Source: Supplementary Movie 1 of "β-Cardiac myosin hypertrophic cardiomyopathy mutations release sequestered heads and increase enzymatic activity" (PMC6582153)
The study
The authors make recombinant human β-cardiac myosin, wild type or carrying single mutations that cause hypertrophic cardiomyopathy, and use purified proteins to test how the mutations affect the motor's activity. One construct, 2-hep HMM, is a two-headed myosin with its light chains and only a very short piece of tail.

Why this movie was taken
It is the wild-type recording in an in vitro motility assay that compares wild-type 2-hep HMM with a mutant, I457T (filmed separately). There are no cells. Wild-type 2-hep HMM is fixed to the coverslip by a C-terminal tag and is not visible. The bright objects are bovine cardiac actin filaments (5 nM) labelled with TMR-phalloidin, in 2 mM ATP with an oxygen scavenger, at 23 °C. Single-panel TIRF microscopy, 100x objective, 1 frame per second with 300 ms exposure; printed clock 0 to 59 s. Scale bar 10 µm.

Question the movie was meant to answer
How do actin filaments behave on a surface of wild-type myosin with ATP; do they move, and if so how fast and how uniformly?

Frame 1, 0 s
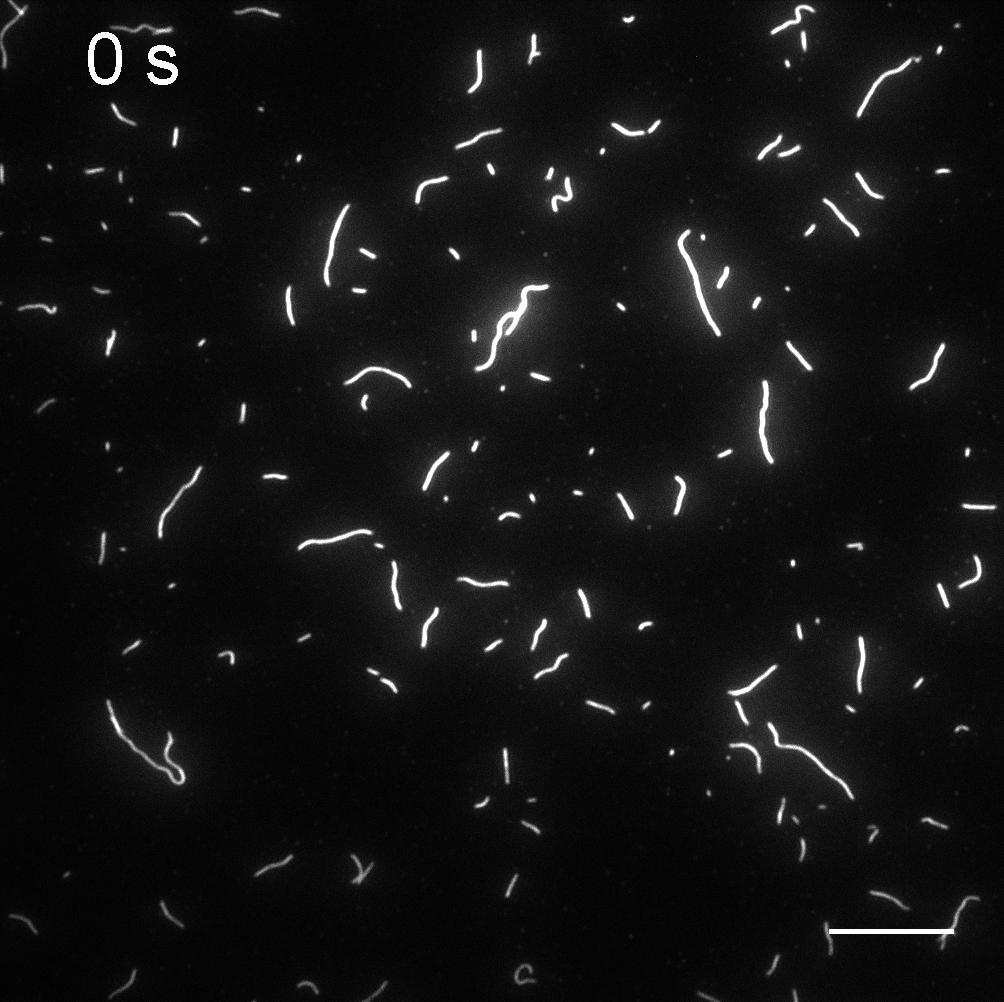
Actin filaments are lying on a carpet of human β-cardiac myosin, the slow motor of the heart ventricle, anchored by its C-terminal tag and unseen; only the TMR-phalloidin-labelled, stabilised actin shows. In the working cycle, ATP binding releases a head from actin, hydrolysis re-primes its lever, and rebinding with phosphate release drives a stroke of several nanometres, with ADP release then opening the site for new ATP. Because the motors are fixed and step toward actin's barbed end, each filament should be pushed pointed end first. With 2 mM ATP, ATP binding should not be limiting, so gliding speed should mainly reflect how long heads stay attached and how far each stroke carries actin. The movie tests that motion and its uniformity, as the wild-type baseline for I457T.

At 0 s, well-separated filaments, from about 1 µm or less to roughly 13 µm, lie in random orientations. Their sharp outlines along the whole length, within the thin TIRF layer, suggest that myosin heads hold them at the surface. Several carry hooks or hairpins tighter than relaxed actin, stiff over about 10 µm or more, would usually adopt, probably because heads constrain or push them at several points. One frame cannot distinguish gliding from passive binding, nor reveal polarity.

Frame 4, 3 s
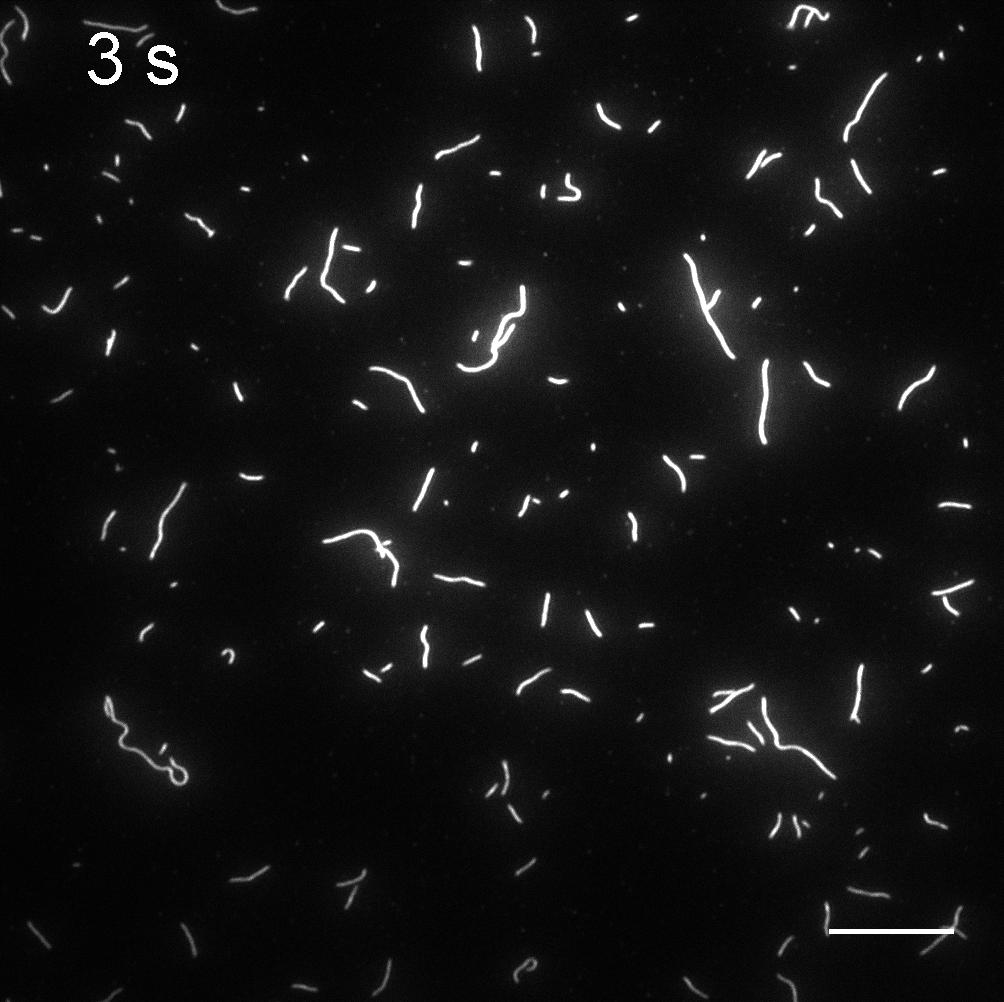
The surface-bound myosin is working: ATP-driven strokes propel most actin filaments along their own axes in many directions, ruling out passive binding for these filaments. Leading ends find new paths while bodies follow. The long filament with a hooked rear end pulls that hook straight as its opposite end advances, showing which end leads, presumably the pointed one.

Over 3 s, several clearly traceable filaments advance about 1.7–2.1 µm, or roughly 0.6–0.7 µm/s, at similar rates whether about 2 or 8 µm long. This fits many heads acting together, with speed probably limited by how quickly attached heads release (in other work, ADP release) rather than by head number.

Uniformity is incomplete: some very short filaments barely move, and one small hook stays in place, perhaps held by inactive heads or nonspecific contacts. The longest filament, about 13 µm, becomes wavier while its tip hardly advances, suggesting that local resistance bends actin while motors behind keep pushing. Its thickened tip is not a fold: a second filament of about 1.3 µm lies along it, doubling the fluorescence there, and slides toward the tip on the same track. Crossing filaments show no obvious stalling yet.

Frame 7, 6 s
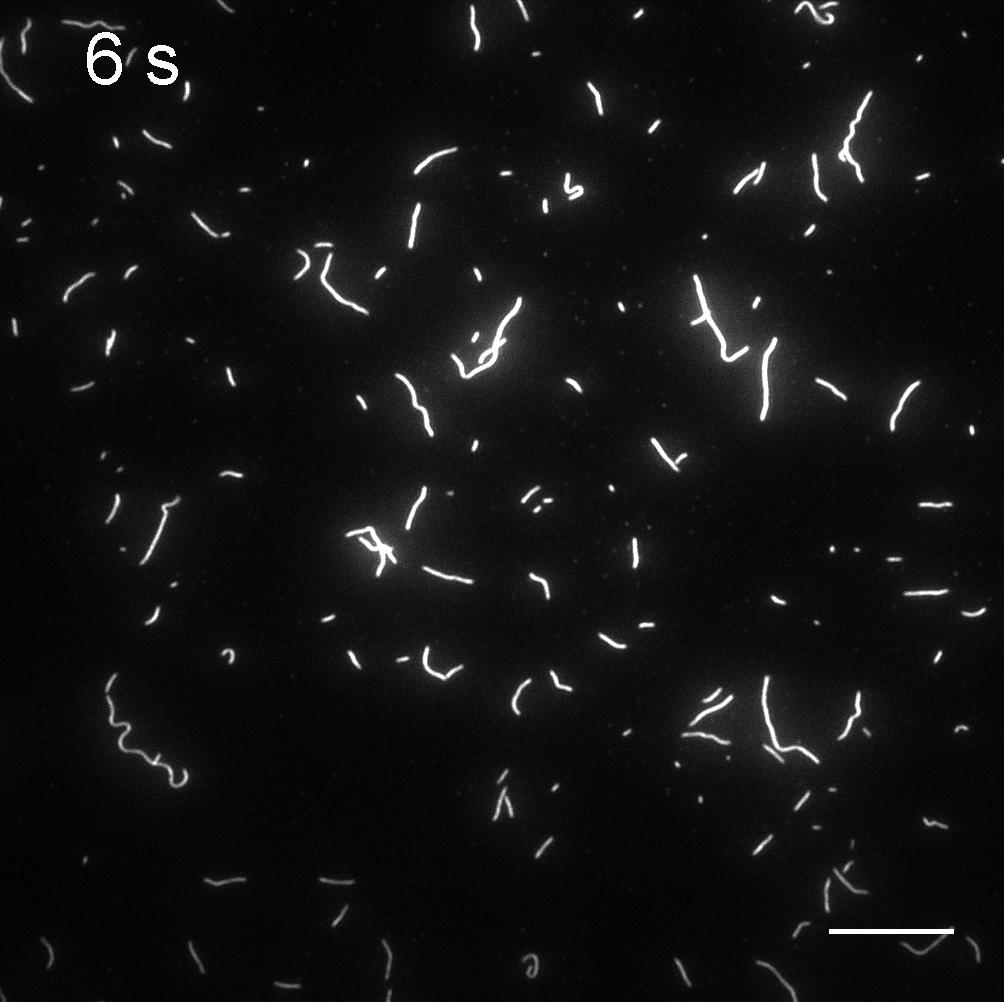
The wild-type myosin keeps a steady pace: several mid-length and long filaments again advance about 1.9 µm in 3 s (roughly 0.6 µm/s), with no obvious slowing since the first interval. Attached heads guide each filament body, while the free leading tip probably fluctuates until another head captures it. One filament of about 9 µm shows this clearly: its tip turns sharply, and the body begins feeding through the same bend.

A short filament passes most of the way across that long one without an evident stall, strengthening the earlier hint that crossings offer little resistance. The 1.3 µm filament riding along the longest one slides off its tip and glides away alone, so heads can drive two filaments along one track. Elsewhere, a long and a shorter filament meet head-on and overlap, and the long one becomes wavy, probably because its rear is still being driven while its front is impeded.

The slow fraction persists. Several of the shortest filaments and the small hook have hardly moved again, favouring lasting tethering, perhaps by inactive heads, over a brief pause. Because other short filaments do move, shortness alone does not explain arrest.

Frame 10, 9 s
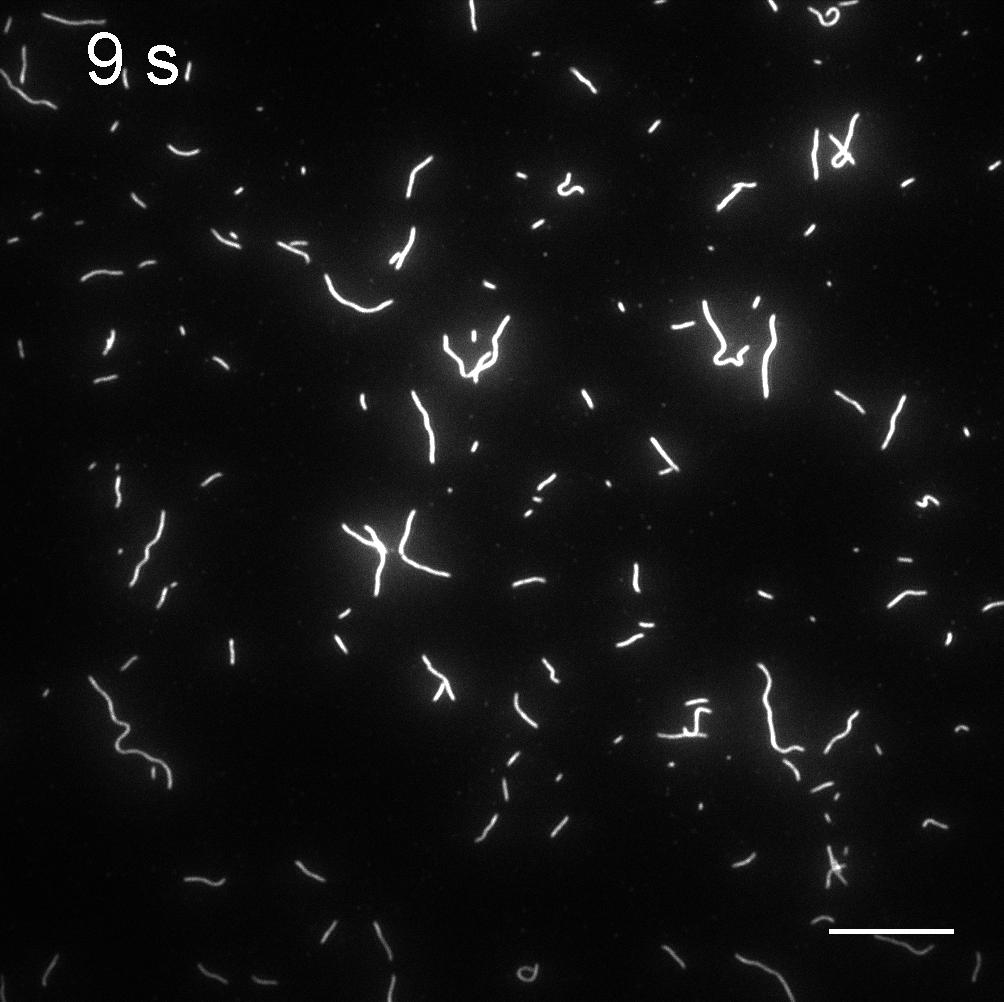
Wild-type heads keep pushing at about 0.6–0.7 µm/s, and now actin shows what happens when its front is held while that push continues. In one roughly 8 µm filament in the central field, the trailing end advances about 2 µm but its hooked tip barely moves, so the excess length buckles into a kink just behind the tip. A shorter, initially straight filament crumples into a squiggle over the same 3 s, probably the same process. The rear's undiminished pace suggests the resisting load is small: bending micrometre-long actin takes a piconewton or less. An inactive head or nonspecific contact could hold the tip.

Unobstructed filaments pull their trailing hooks straight. Two filaments meet tip to tip and now resemble one bent filament, but their separate approaches argue for overlap rather than annealing. A small filament clears its crossing with the buckled one. Several very short filaments remain fixed, consistent with lasting tethering.

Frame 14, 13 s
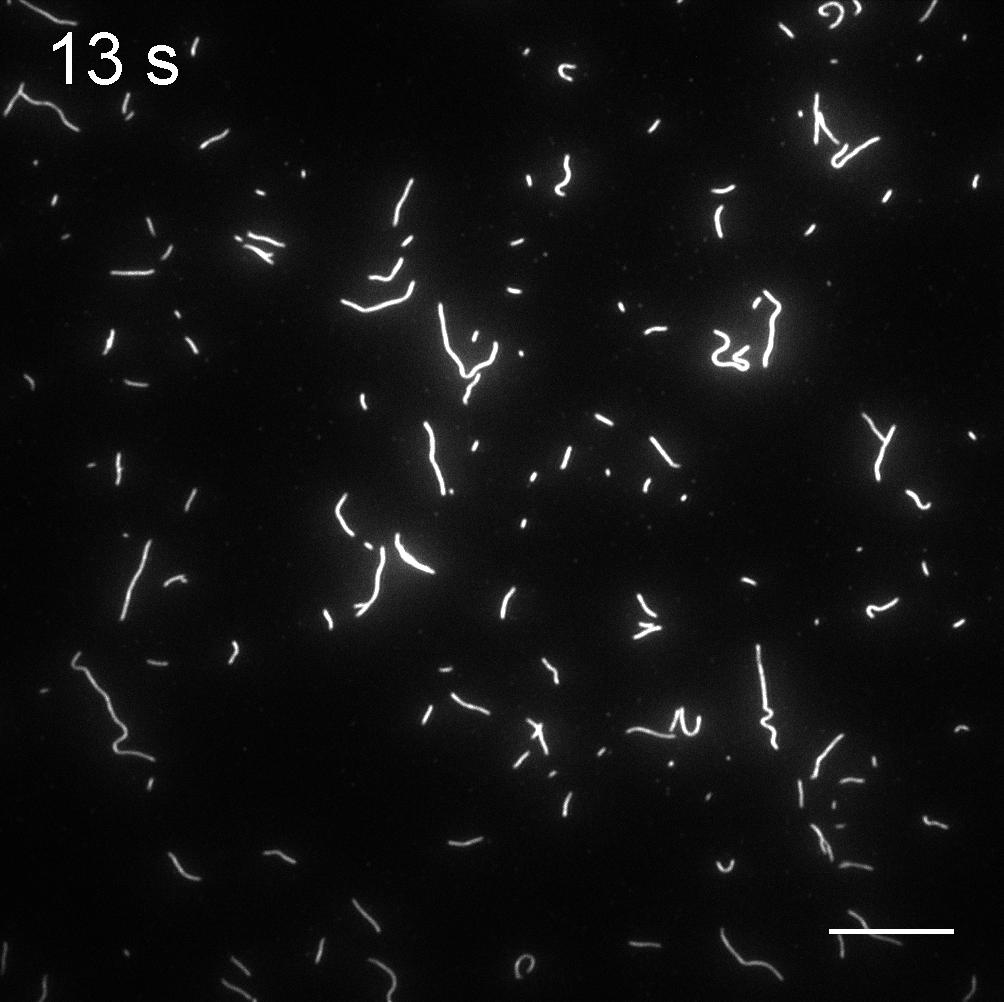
Wild-type heads hold their pace: mid-length and roughly 13 µm filaments advance about 2.5 µm in 4 s (0.6–0.65 µm/s). The longest one threads through a bend that stays in place, so heads along its body keep it on its track.

The two filaments that met tip to tip now settle the overlap question. Their joined outline shortens from about 7.5 to 4 µm and brightens, as opposite-polarity filaments sharing one track would do; annealed actin could not shorten this way. Nearby crossed filaments also separate and keep moving.

Held tips have different fates. The buckled 8 µm filament keeps its tip in place while its rear is driven into tighter folds. The crumpled short filaments begin to open as an end advances, so their hold was probably brief, perhaps a weak contact or slow-releasing head. Meanwhile, a straight 3 µm filament curls into a C as its rear catches up. Several tiny filaments remain fixed.

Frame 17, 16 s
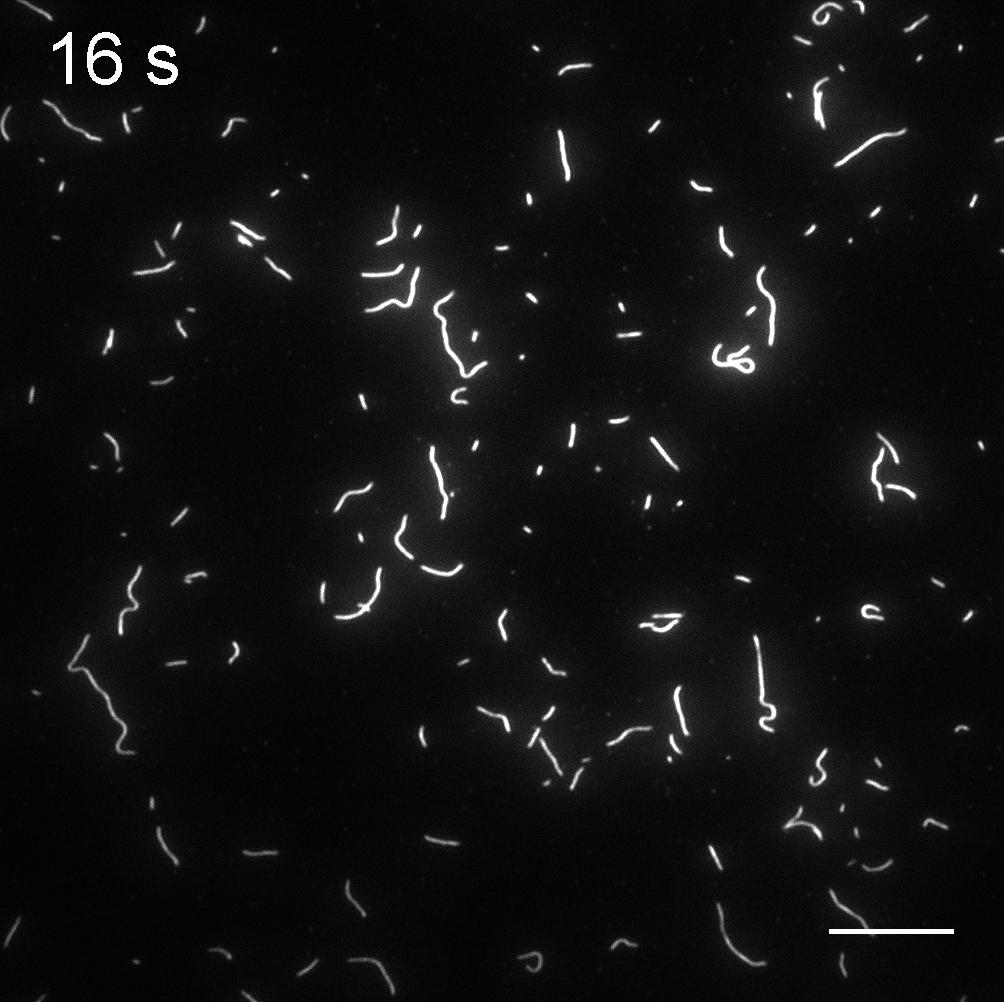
Wild-type heads keep moving actin at about 0.6–0.7 µm/s, and the two filaments that met tip to tip now pull fully apart in opposite directions. Their roughly 4 µm overlap clears within 3 s, about twice the single-filament speed. This confirms opposite polarity without annealing and suggests neither slowed the other appreciably, probably because enough heads remained available to each.

Holds that crumpled other filaments are releasing: one tightly folded filament and a squiggle reopen into nearly straight 4 µm filaments, so their buckling was elastic and reversible. The 8 µm filament is instead pushed into still tighter loops, its hold unbroken. A straight filament of about 6.5 µm newly kinks as its rear advances 2 µm and its front only about 1 µm, so partial drag is enough to buckle it.

A straight 3 µm filament barely moves over this interval, so arrest is not confined to the tiniest filaments; probably local inactive heads or surface contacts hold it.

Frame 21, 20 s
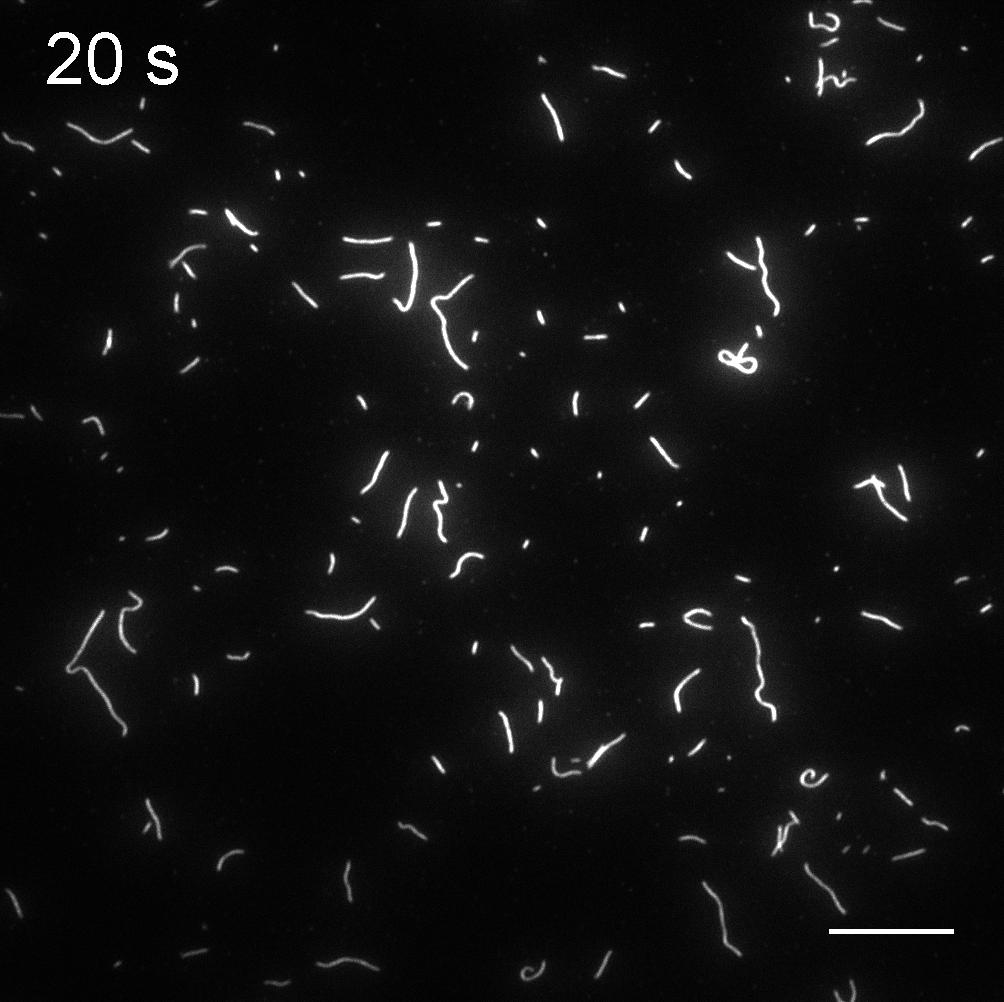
The wild-type heads keep their pace, with tips of the longest filaments again advancing about 2.1–2.4 µm in 4 s (0.5–0.6 µm/s). Two of these filaments still feed through sharp bends that stay fixed on the surface, so the bends mark where heads hold the track. The pair that overlapped and separated keeps gliding apart, with no lasting impairment.

Buckling continues where a front lags. A second filament of about 6 µm, in the central field, which had kept pace at both ends until 16 s, now advances nearly 3 µm at its rear and about 2 µm at its front, folding the body into a zigzag. Its tip still creeps, so this looks like drag or a slipping contact rather than a firm anchor. The filament that kinked earlier stays folded but moves about 2 µm at each end, so its front has largely recovered. The looped 8 µm filament draws its outer hook into a compact figure of eight without escaping, so its front probably remains anchored while heads drive the rest around.

A C-shaped filament opens into a straight 3 µm one, another reversible bend. The stationary 3 µm filament and several tiny ones have still not moved, favouring lasting tethering.

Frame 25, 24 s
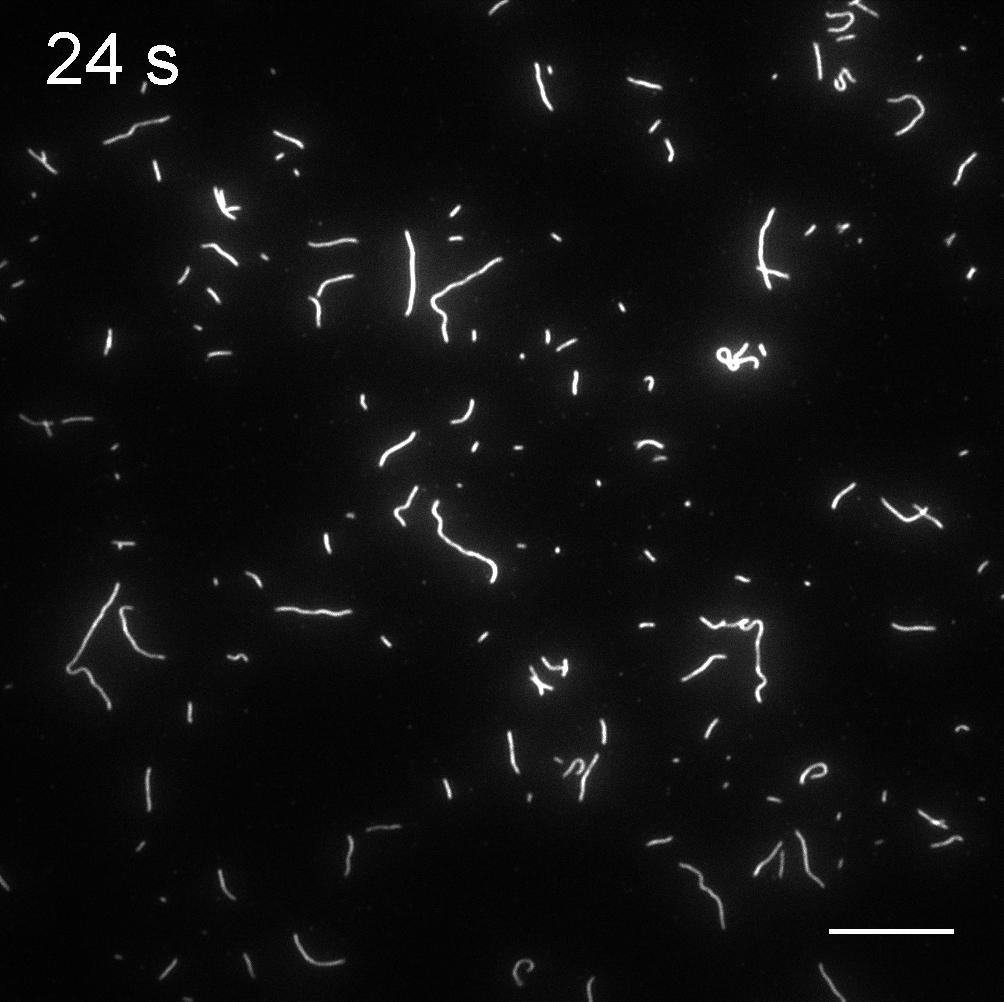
Wild-type heads keep driving free filaments at about 0.6–0.7 µm/s: two long ones move 2.4–2.8 µm in 4 s through bends that stay fixed. A roughly 7 µm filament creeps only about 1 µm, yet it stays straight and draws out its trailing hook. It is probably dragged near its rear, which stretches actin, whereas front drag buckles it.

The same force can break actin. The stationary 3 µm filament bends sharply at one end, then a piece of just under 1 µm separates from the remaining arc. The two pieces together match the original length and total fluorescence, and the intact filament was evenly bright, which argues against a second filament hidden along it. Severing under bending strain is therefore the best reading; in other motility assays, myosin motor activity also fragments actin (PMC7948409). The figure of eight partly opens, but release and breakage cannot be distinguished there.

The zigzag filament runs into the tail of a 3 µm filament, and they now form a continuous outline about 8 µm long. Shared direction makes tracking end to end possible; annealing is unproven. Several tiny filaments remain tethered.

